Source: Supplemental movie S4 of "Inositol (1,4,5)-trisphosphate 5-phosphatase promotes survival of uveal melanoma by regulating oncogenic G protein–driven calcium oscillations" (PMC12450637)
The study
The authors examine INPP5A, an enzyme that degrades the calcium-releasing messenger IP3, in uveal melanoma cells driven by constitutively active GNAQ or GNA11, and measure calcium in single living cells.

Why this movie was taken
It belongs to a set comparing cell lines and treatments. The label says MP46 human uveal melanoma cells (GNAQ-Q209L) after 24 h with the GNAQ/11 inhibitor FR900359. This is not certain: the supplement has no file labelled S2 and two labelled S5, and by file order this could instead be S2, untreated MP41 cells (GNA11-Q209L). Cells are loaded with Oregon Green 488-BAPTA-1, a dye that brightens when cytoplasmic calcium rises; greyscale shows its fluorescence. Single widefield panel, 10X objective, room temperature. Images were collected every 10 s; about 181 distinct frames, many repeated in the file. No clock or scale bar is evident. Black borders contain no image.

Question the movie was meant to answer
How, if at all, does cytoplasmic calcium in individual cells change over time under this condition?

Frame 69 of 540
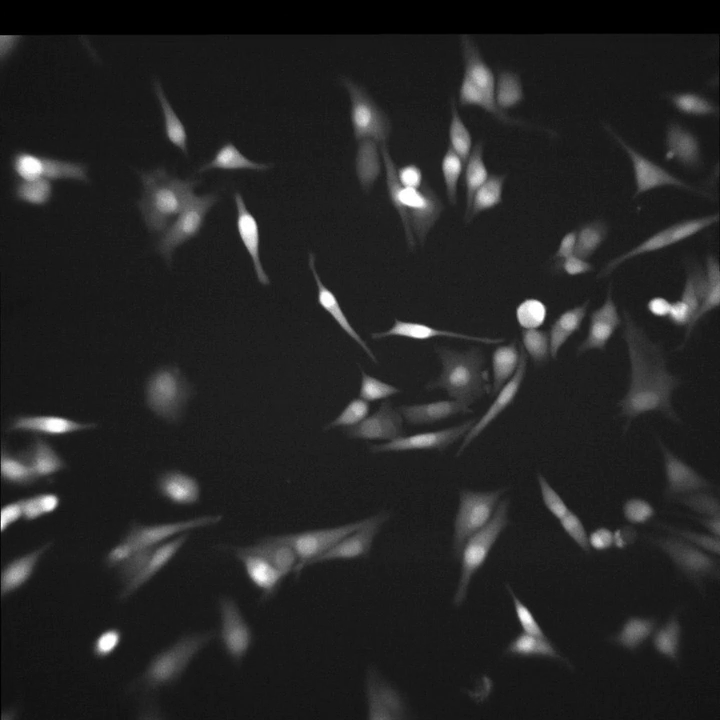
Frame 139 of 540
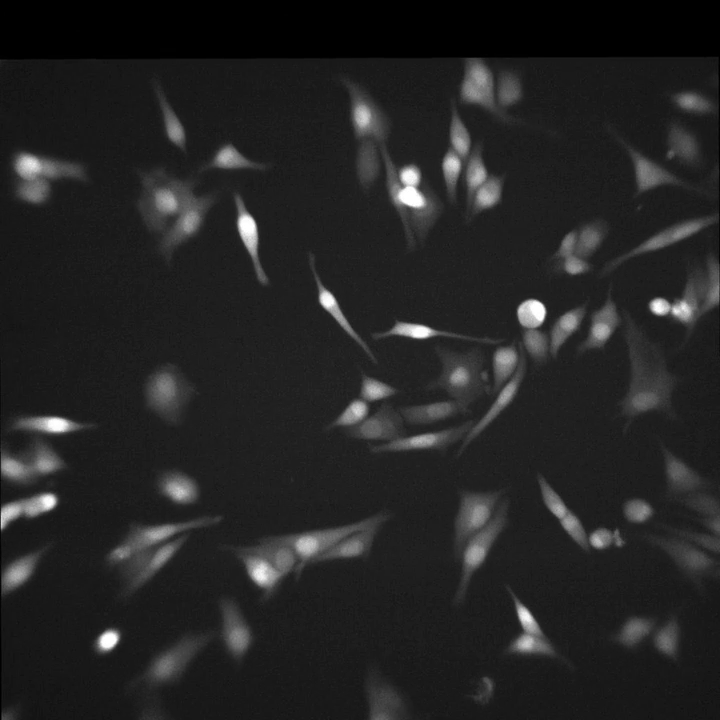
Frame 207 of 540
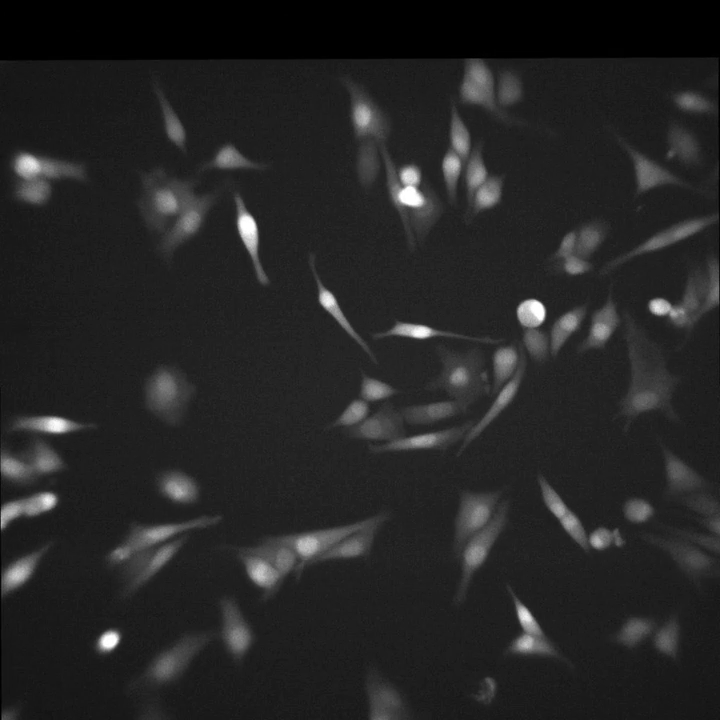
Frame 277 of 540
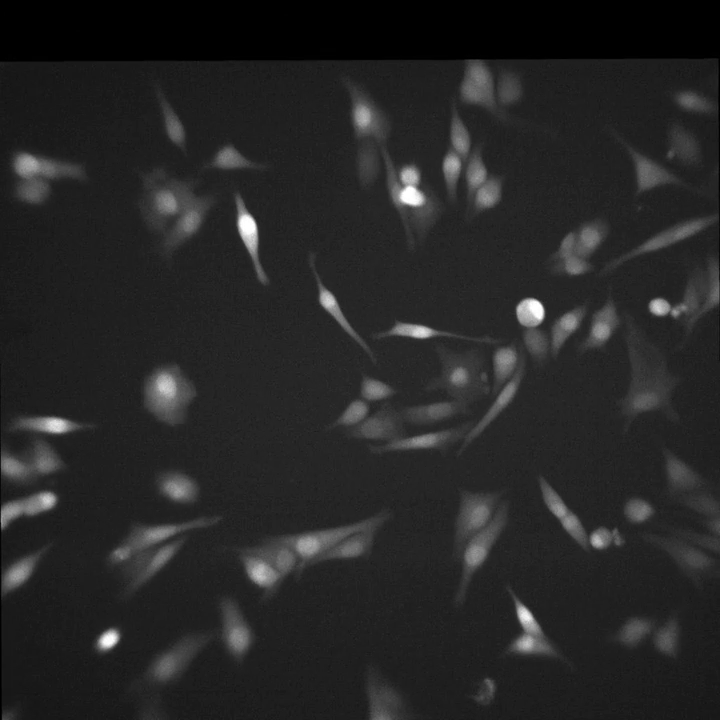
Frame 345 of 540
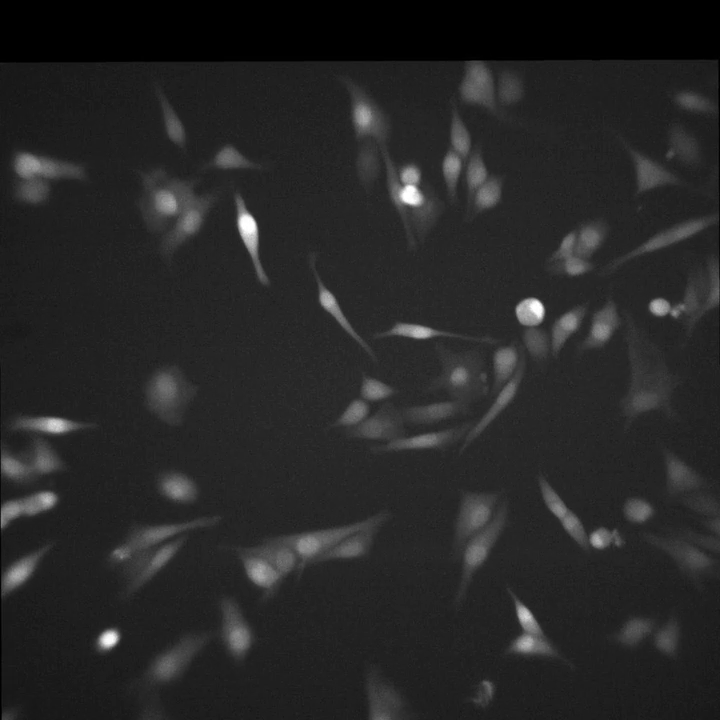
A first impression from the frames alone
Touching cells fire in sequence tens of seconds apart, with the same leader repeatedly in one pair. Seen: at the tapered end, one cell is raised at 6-7 min and its neighbour brightens as it fades; the same order recurs later with about a 30 s lag. In the three-cell cluster, the left cell peaks about 40 s after the upper cell. The summary measured a usual delay of about 47 s in six pairs, half of that in shuffled timing. Established: IP3 and calcium can pass gap junctions, and released ATP can trigger neighbours. Inference: the lag is too long for optical spill and slow for free calcium diffusion over one cell width, so it could be the time the follower needs to reach its own release threshold after receiving IP3. If so, cells with low IP3 could be driven by cells with high IP3, and a single-cell count would overstate how many cells are autonomous oscillators. The pairs were picked by eye, which limits confidence.

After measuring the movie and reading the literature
Calcium relay between touching cells not shown
In one of three pairs of touching eye-melanoma cells picked by eye, the same cell fired first all four times, 34 to 83 seconds ahead, but the order reversed in the other two pairs, and the excess of delayed firing across the movie rested on the picked pairs.

No test here can show what passes between cells: junction block, apyrase and IP3 uncaging need new experiments. Timing can be tested, and it does not support a general relay.

The cells show slow spontaneous transients; 27 of 84 segments had three or more. That does not fit the label "FR900359", since the paper plots almost no oscillating cells with that drug. The movie is more likely untreated MP41 (inference).

The named events are present, but order is constant in only one of three places. At the tapered end of the central cluster the upper cell precedes its touching neighbour in four of four cycles, by 83, 54, 50 and 34 s. In the three-cell cluster the upper cell leads once, then the left cell leads by about 50 s. In the elongated pair the lags are +82, +11, +45 and -60 s. The first reader's own refutation, swapping of leader and follower, is met in two of three.

I then shuffled traces among cell positions, which keeps any rhythm shared by the field. Among seven touching pairs left after removing suspected split cells and spill, partner onsets at 20-90 s were more common than expected (0.257 against 0.096, p=0.016). Without the tapered-end leader p=0.21, and without that pair and the elongated pair p=0.50; fewer pairs also mean less power. Counting any lag, an excess remains (p=0.003-0.004 within 60-90 s without that leader), but this includes possible spill. So some local effect in this movie is not excluded.

The MP46 movie, with 35 touching pairs, has no lagged excess (p=0.9996; p=0.98 or more after removing suspect pairs). Simulated relay in half the pairs was always detected, relay in a quarter was not. Relay in half or more of such contacts is therefore unlikely in MP46, which is probably another line. The other three movies tested add little.

My best account is separate oscillators with similar periods. In the tapered-end pair both cells speed up while their lag shrinks; sister cells would behave so without any signal. I did not simulate this, and constant order is rare among non-touching pairs (2 of 268), so I put it at about 65%, with coupling in a few contacts at about 25%.

I found no pair timing in the paper's calcium figures, the passages read or the supplement. Gap-junction coordination of calcium oscillations is known in other cells. Nothing measured here shows that single-cell counts overstate autonomous oscillators.

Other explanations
1. Weak coupling in a few contacts (IP3 or calcium through gap junctions, or ATP): about 25%. For: the tapered-end group, p=0.016, and the any-lag excess. Against: dependence on two picked pairs, reversals, 16 neighbour pairs with only one active cell, no lagged excess in 35 MP46 pairs. MP46 is another line and the test lacked power for coupling in a quarter of contacts.
2. Optical spill or a cell split in two: likely for the near-zero-lag excess (main after cleaning p=0.006; mmc4 p=0.003; mmc5 p<0.001), though real synchrony is not excluded. It cannot make the separate 34-83 s delays of pair (a); under 3% as its explanation.
3. Field-wide phase alignment after washing or start of illumination: pairs over 300 px apart show a small excess too (0.105 within 90 s). It adds chance matches; shuffling traces among positions keeps it in the null.
4. Shared ancestry (sister cells with similar periods): not testable here, needs no signal, part of the best account.

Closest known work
Nearest opened: PMC5226819 (passages), a model in which gap-junctional calcium and IP3 exchange synchronises neighbours of different sensitivity and a highly sensitive region starts directed waves; it cites hepatocyte work (Hofer 1999; Clair 2001; Dupont 2000, not opened). Same mechanism as the first reader proposes; differs in being a model and not melanoma. PMC3405138 (passages): synchrony of calcium oscillations as a measure of Cx36 coupling in MIN6 beta cells; same kind of measure, other cells. PMC12450637 (opened): same cells and movies, no neighbour analysis found. PMC2928752 (abstract opening only): IP3 through gap junctions in astrocyte networks. Searches on uveal melanoma coupling and melanoma calcium waves returned no lagged firing between uveal melanoma cells. What would be left as new is only the cell type, and that is not established.

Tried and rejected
Any-lag coincidence within 30, 60 and 90 s gave a touching-pair excess in the main movie: all 11 pairs p<0.001; 8 pairs p=0.0016, <0.001, 0.0002; without the leader of (a) p=0.0014, 0.0028, 0.0042. This goes against pure independence; I do not count it as relay because it includes zero-lag spill and split cells, and 13/53 was still in. In mmc4 the same test gave p=0.007, 0.50, 0.91, i.e. only near-zero lag. The mmc4 lagged value lies below its shuffled level (p=0.9996); I have no tested explanation for that deficit. Near-zero-lag test as positive control: it detects touching pairs in main (p=0.006), mmc4 and mmc5, not in mmc6 or mmc7. Regression on neighbours: 46 explained 62%, 49 76%, 53 70%; the follower of (a) only 29%. The 47 s mean over six eye-picked pairs could not be reproduced because the pairs were not specified. Limits: removals made after seeing traces; 7 clean pairs; dropping nominated pairs also lowers power; 10 s sampling; compressed video; mmc4 segments not inspected one by one.

